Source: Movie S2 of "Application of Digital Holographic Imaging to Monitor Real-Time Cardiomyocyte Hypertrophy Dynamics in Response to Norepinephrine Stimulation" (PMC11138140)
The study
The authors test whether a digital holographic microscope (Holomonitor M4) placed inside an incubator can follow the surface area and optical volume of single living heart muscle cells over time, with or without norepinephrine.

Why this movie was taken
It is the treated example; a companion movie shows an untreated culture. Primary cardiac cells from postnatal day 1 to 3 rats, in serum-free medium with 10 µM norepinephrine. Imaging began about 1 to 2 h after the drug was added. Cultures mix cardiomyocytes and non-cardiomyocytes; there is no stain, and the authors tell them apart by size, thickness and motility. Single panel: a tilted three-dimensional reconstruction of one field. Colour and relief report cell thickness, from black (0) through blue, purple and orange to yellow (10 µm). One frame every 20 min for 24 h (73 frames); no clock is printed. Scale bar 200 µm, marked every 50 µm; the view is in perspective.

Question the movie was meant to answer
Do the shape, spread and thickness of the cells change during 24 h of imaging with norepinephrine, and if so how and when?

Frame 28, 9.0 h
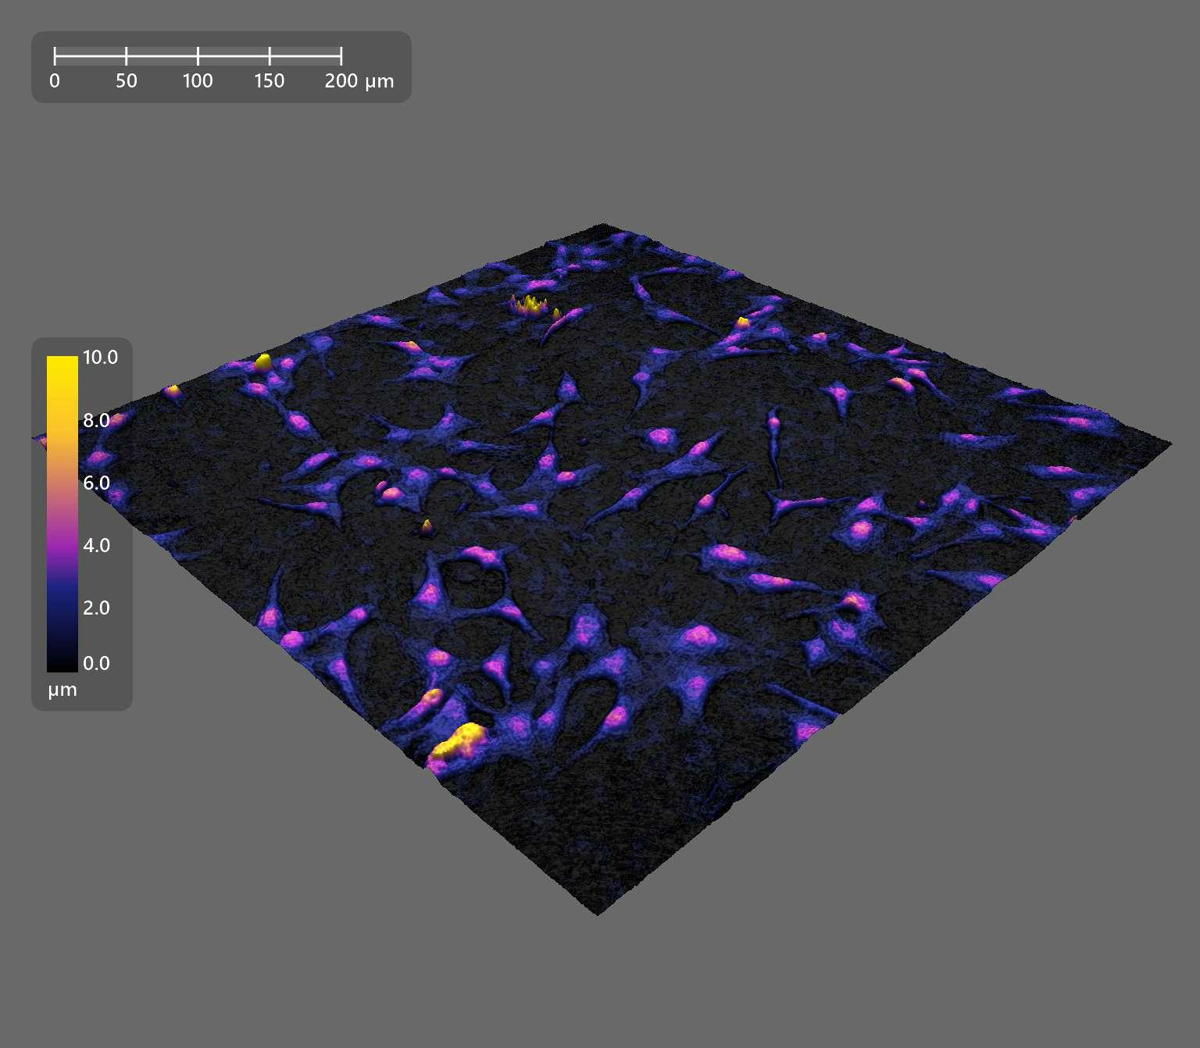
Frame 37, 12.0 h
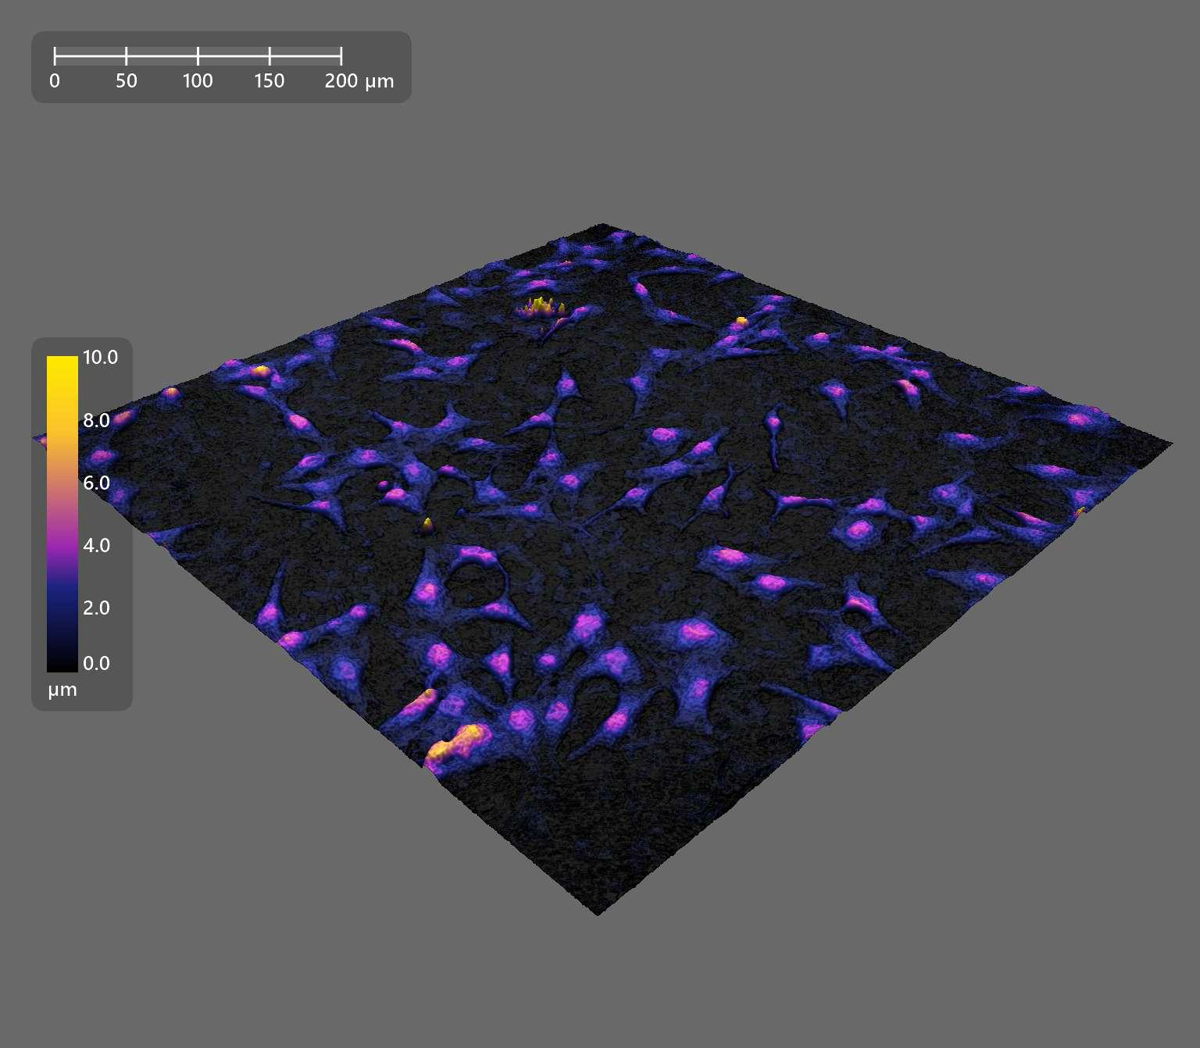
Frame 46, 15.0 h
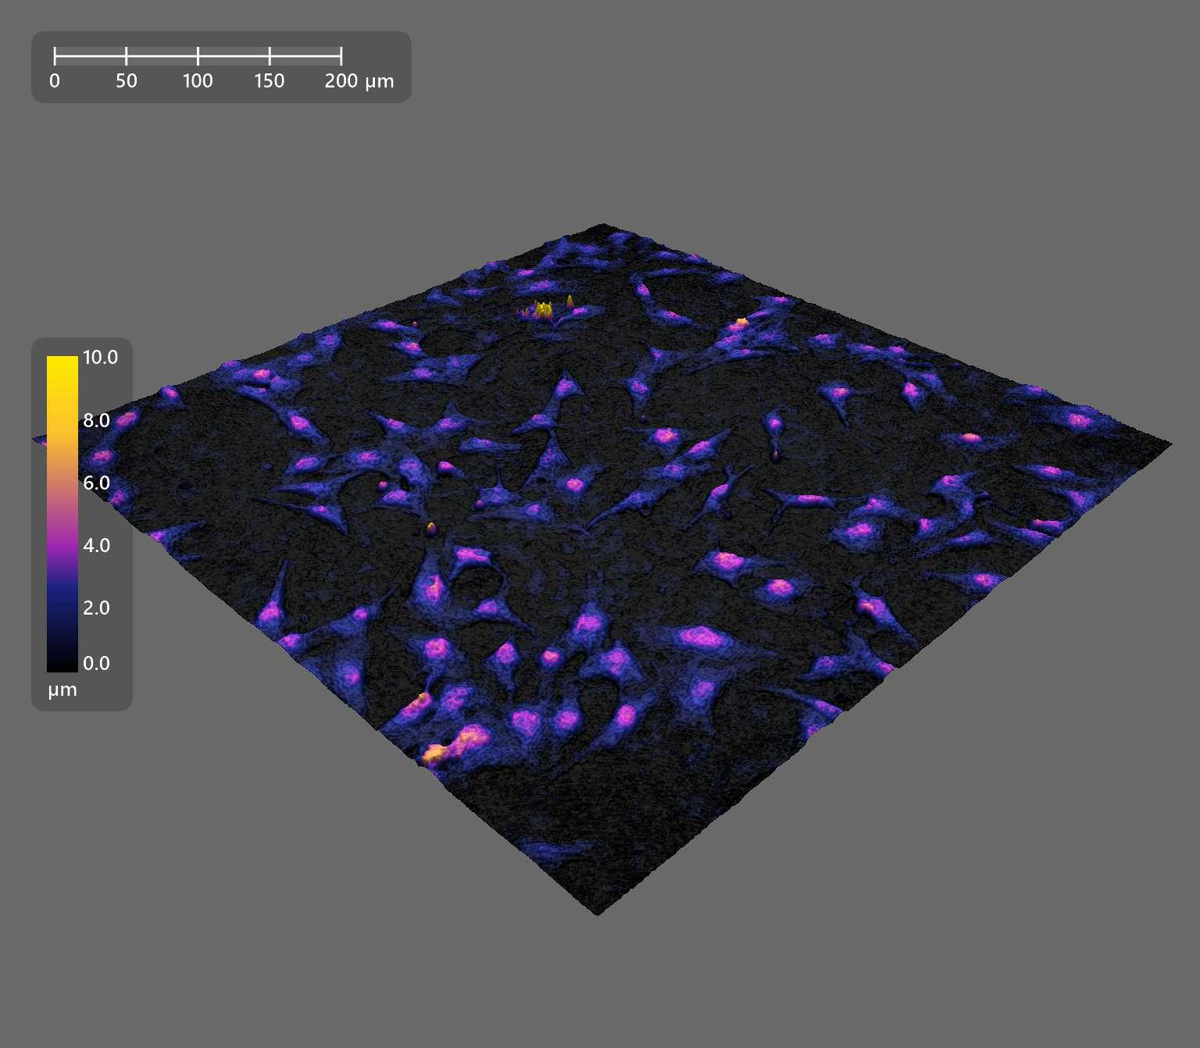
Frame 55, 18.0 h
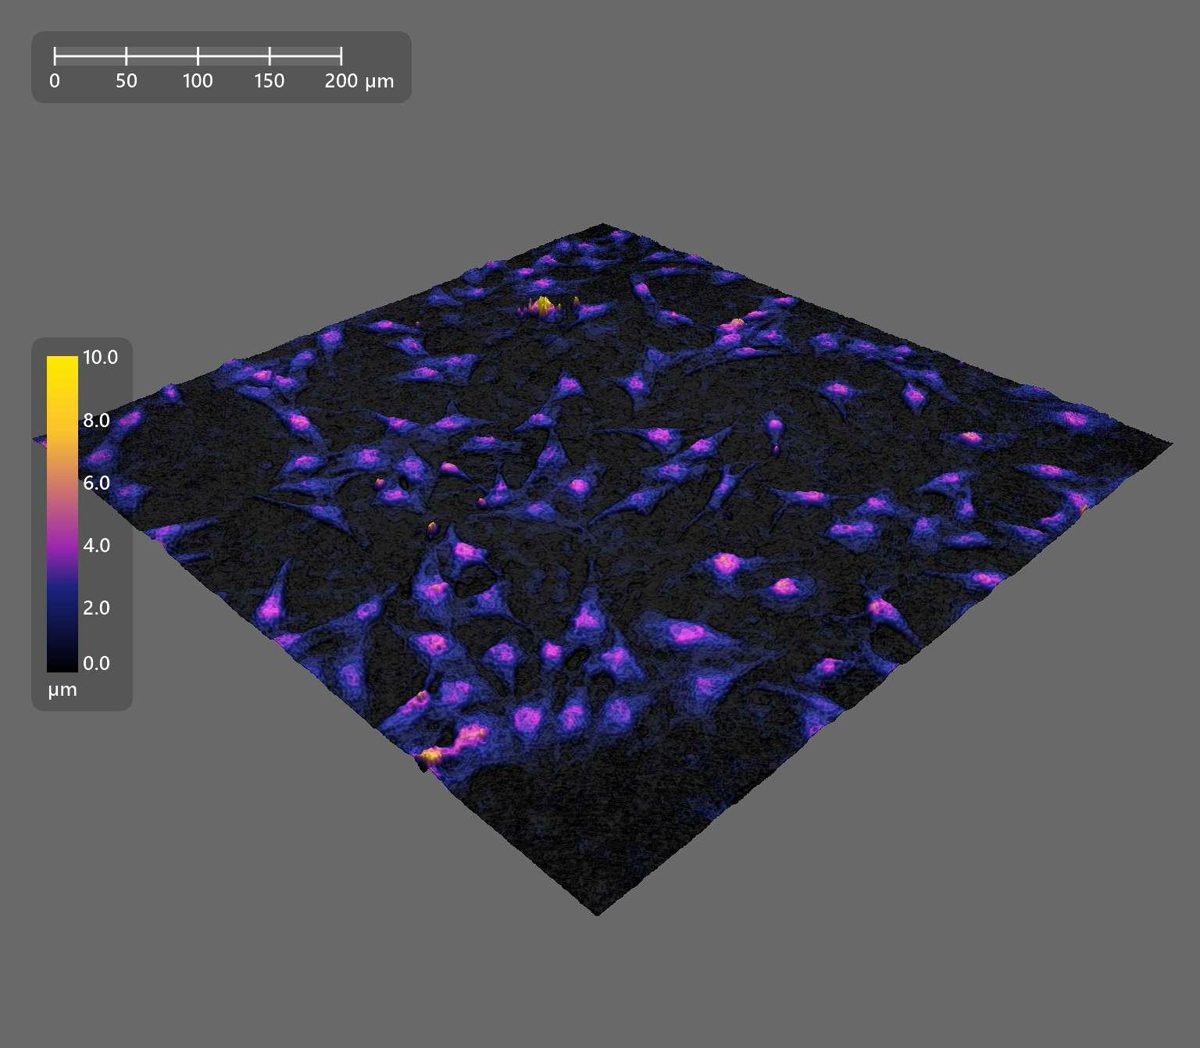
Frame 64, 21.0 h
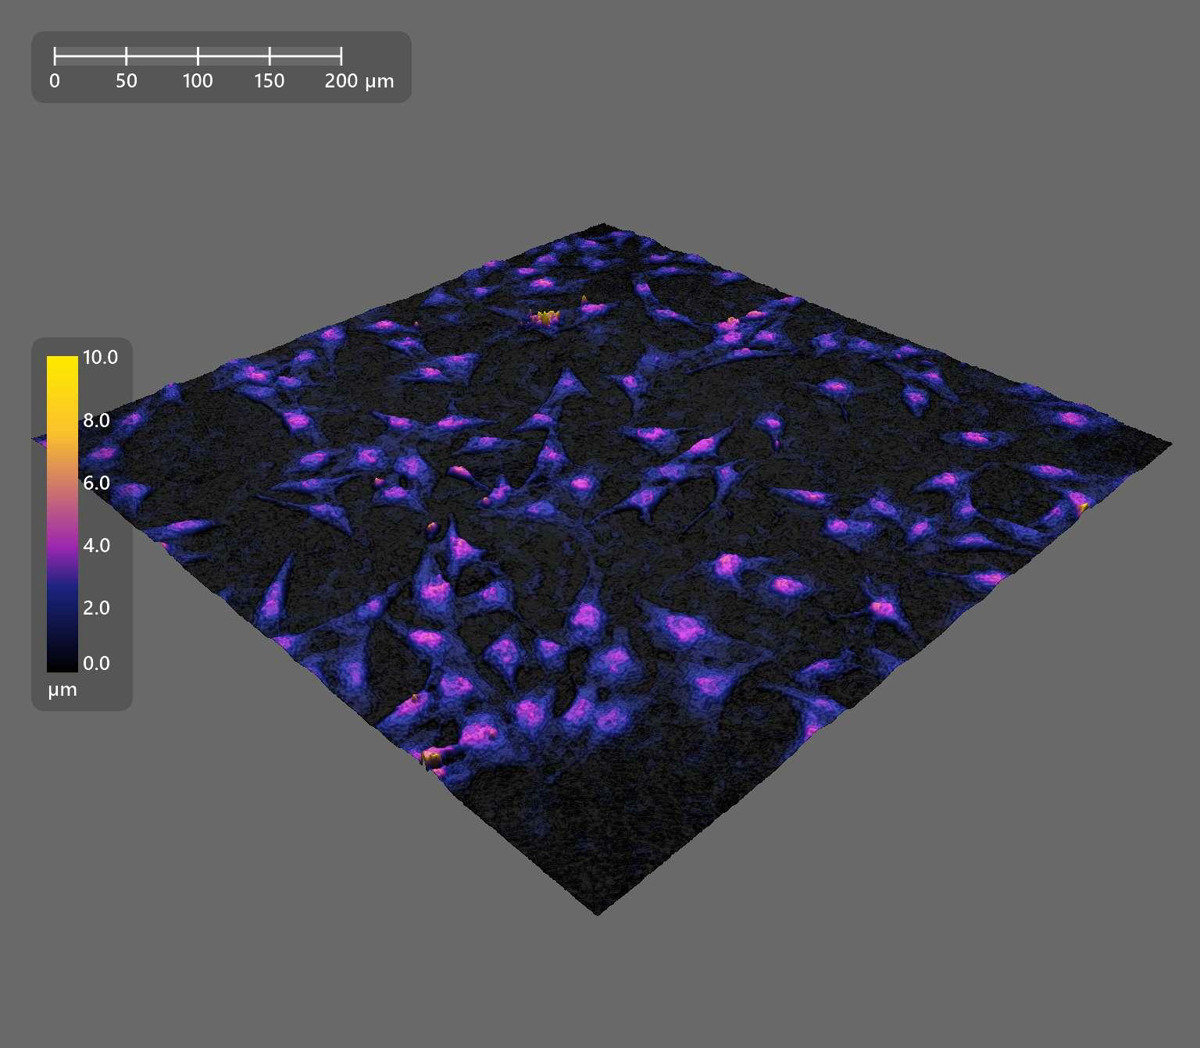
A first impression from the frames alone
Covered area and summed thickness rise while cell centres stay level. The frames show cells becoming broader with few tall bodies left by 24 h, while most centres remain near 3-4 µm. Earlier measurements in the notes put covered area up about 40% and summed thickness up about a quarter, flat to about 8 h and rising mainly after 12 h. Spreading alone would conserve volume, so the delayed rise is the best candidate for real growth. If real, growth is lateral instead of vertical, so a height readout alone would miss it. Thin margins crossing the detection limit, loss of clipping at 10 µm, cell entry and baseline drift could produce part of it. The untreated companion was reported as nearly flat, but density and cell mix differ.

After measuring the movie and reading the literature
Treated heart cells grow sideways, mostly not taller
In one norepinephrine-treated field, 59 of 62 tracked cells gained optical volume over 24 h (median about 40%) and 46 of 62 did so by spreading without becoming clearly taller, against 38 and 17 of 80 in one untreated field; the gain in area and volume is already the source paper's main result.

What cannot be tested comes first. With one treated and one untreated field, no stain and no blocker, these movies cannot show that norepinephrine is the cause, that the cells are cardiomyocytes, or that optical volume is added cell material.

The first reader saw covered area and summed thickness rise while cell centres stayed level, and suspected lateral growth. The observation holds, with a correction about heights, and its core is the source paper's own result.

I flattened the tilted view, turned colour back into thickness with the printed scale and subtracted local background. Covered area rose 1.43-fold and summed thickness 1.33-fold; the untreated companion changed by about 1% or less. With no threshold the rise is still 1.32-fold. Spreading the first frame artificially at constant volume lowers measured volume, and leaving out tall pixels makes the gain larger, so neither margins nor clipping explains it. Background did not drift.

Cell by cell, optical volume rose in 59 of 62 treated and 38 of 80 untreated cells, with medians of 1.42 and 0.98. Dropping doubtful tracks leaves 50 of 51 and 24 of 53. The median treated cell was flat until about 8.5 h (interval 6 to 12 h), then grew.

Growth was mostly sideways: 46 of 62 treated cells gained area and volume without becoming over 10% taller, against 17 of 80. But 'level' describes the median only. Twenty-nine cells sank by over 10% and 11 rose. Heights converged: 21 of 23 initially tall treated cells flattened by 12 h, against 10 of 37 untreated. My first idea, that they flatten at constant volume and then grow, fits only 9 of 23 and is not kept as a finding.

Other results went against the reading. The large, slow cells most likely to be cardiomyocytes gained less (1.23-fold, n=18) than the rest (1.48-fold), though choosing large cells biases this down. Untreated cells rose about 8% mid-movie and returned. The paper's 2 h volume onset was not seen here.

The paper plots the main finding: volume 1.39-fold with norepinephrine, 0.98-fold without, non-cardiomyocytes unchanged, and full area and volume curves. Its Fig. 2A even pictures treated cells flattening. Figure S1 could not be opened. Other papers I read measure area in fixed cells. What is left is a number for height convergence in one field; raw phase data from the ten positions per condition, split by starting height and stained, would test it.

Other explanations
1. Thin margins crossing the detection limit. Against: x1.32 with no threshold; volume-conserving blur of frame 1 lowers measured volume (0.97 to 0.87) while raising area. For: the authors warn that thin processes are missed. Sole cause 5%.

2. Loss of clipping at 10 µm. Against: pixels above 7 µm only about 0.2% of the field; excluding tall pixels raises the gain. 2%.

3. Cell entry or division. Against: count nearly flat to about 19 h; 59 of 62 tracked cells gained. For: about 10 late extra centres may add to the field total. Sole cause 3%.

4. Segmentation or tracking errors in crowded areas. Against: dropping jumpy tracks leaves x1.42, 50 of 51 up. For: watershed borders between touching cells are uncertain. Sole cause 3%.

5. Baseline drift or display scaling. Against: background flat; companion shows no net change. 3%.

6. Spreading at conserved volume. Against: volume rises. For: 9 of 23 initially tall treated cells flattened by over 10% with volume within 10% from about 2 to 12 h. As the whole story 5%.

7. Field or density difference instead of drug. Not excluded with one field each; matching starting heights leaves the difference, and the paper's 187 and 256 cells argue against. 15%.

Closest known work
Nearest: PMC11138140 (opened in full): same experiment, same area and volume result. Left as new: only numbers for height (the height spread narrows; tall treated cells flatten), already visible in its Fig. 2A.

PMC8774121 (passages read): 1 µM norepinephrine increases surface area of neonatal rat ventricular cells at 24 and 48 h, not blocked by metoprolol; fixed cells, area only.

PMC4190898 (passages read): phenylephrine increases rat cardiomyocyte area in low serum; area only.

PMC3750294 (passages read): phenylephrine enlarges neonatal myocytes at 2 days; no time-lapse or height in the passages returned.

PMC12621799 (one passage read): agonist control of cardiomyocyte area and elongation; no height result in what I saw.

PMC7463699 (abstract opening only): phase imaging of spreading fibroblasts; other cell type.

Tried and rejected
- 'Two routes to one thickness' (my first version): narrowed after counting, 9 of 23.
- 'Height held level in each cell': only 22 of 62 within 10%.
- Cardiomyocyte-only effect: not supported here; large slow cells x1.23 (n=18), the rest x1.48 (n=44).
- Trade-off of height for area cell by cell: rho -0.11, p=0.40.
- The paper's 2 h volume onset: not seen; median ratio to frame 1 is 1.02 at 2 h and 0.99 at 4 h, mean 1.05 and 1.01. One field cannot contradict 187 pooled cells.
- Second colour inversion by colour differences: before background subtraction it gave the same direction for area and total, but handles dark pixels poorly.
- Growth check: frame 1 times 1.3 reads x1.355, so growth is detected and slightly overstated.
- Eight literature searches found no height-resolved time course beyond the source paper; not exhaustive.
- Not possible here: raw phase, stains, blockers, more fields.

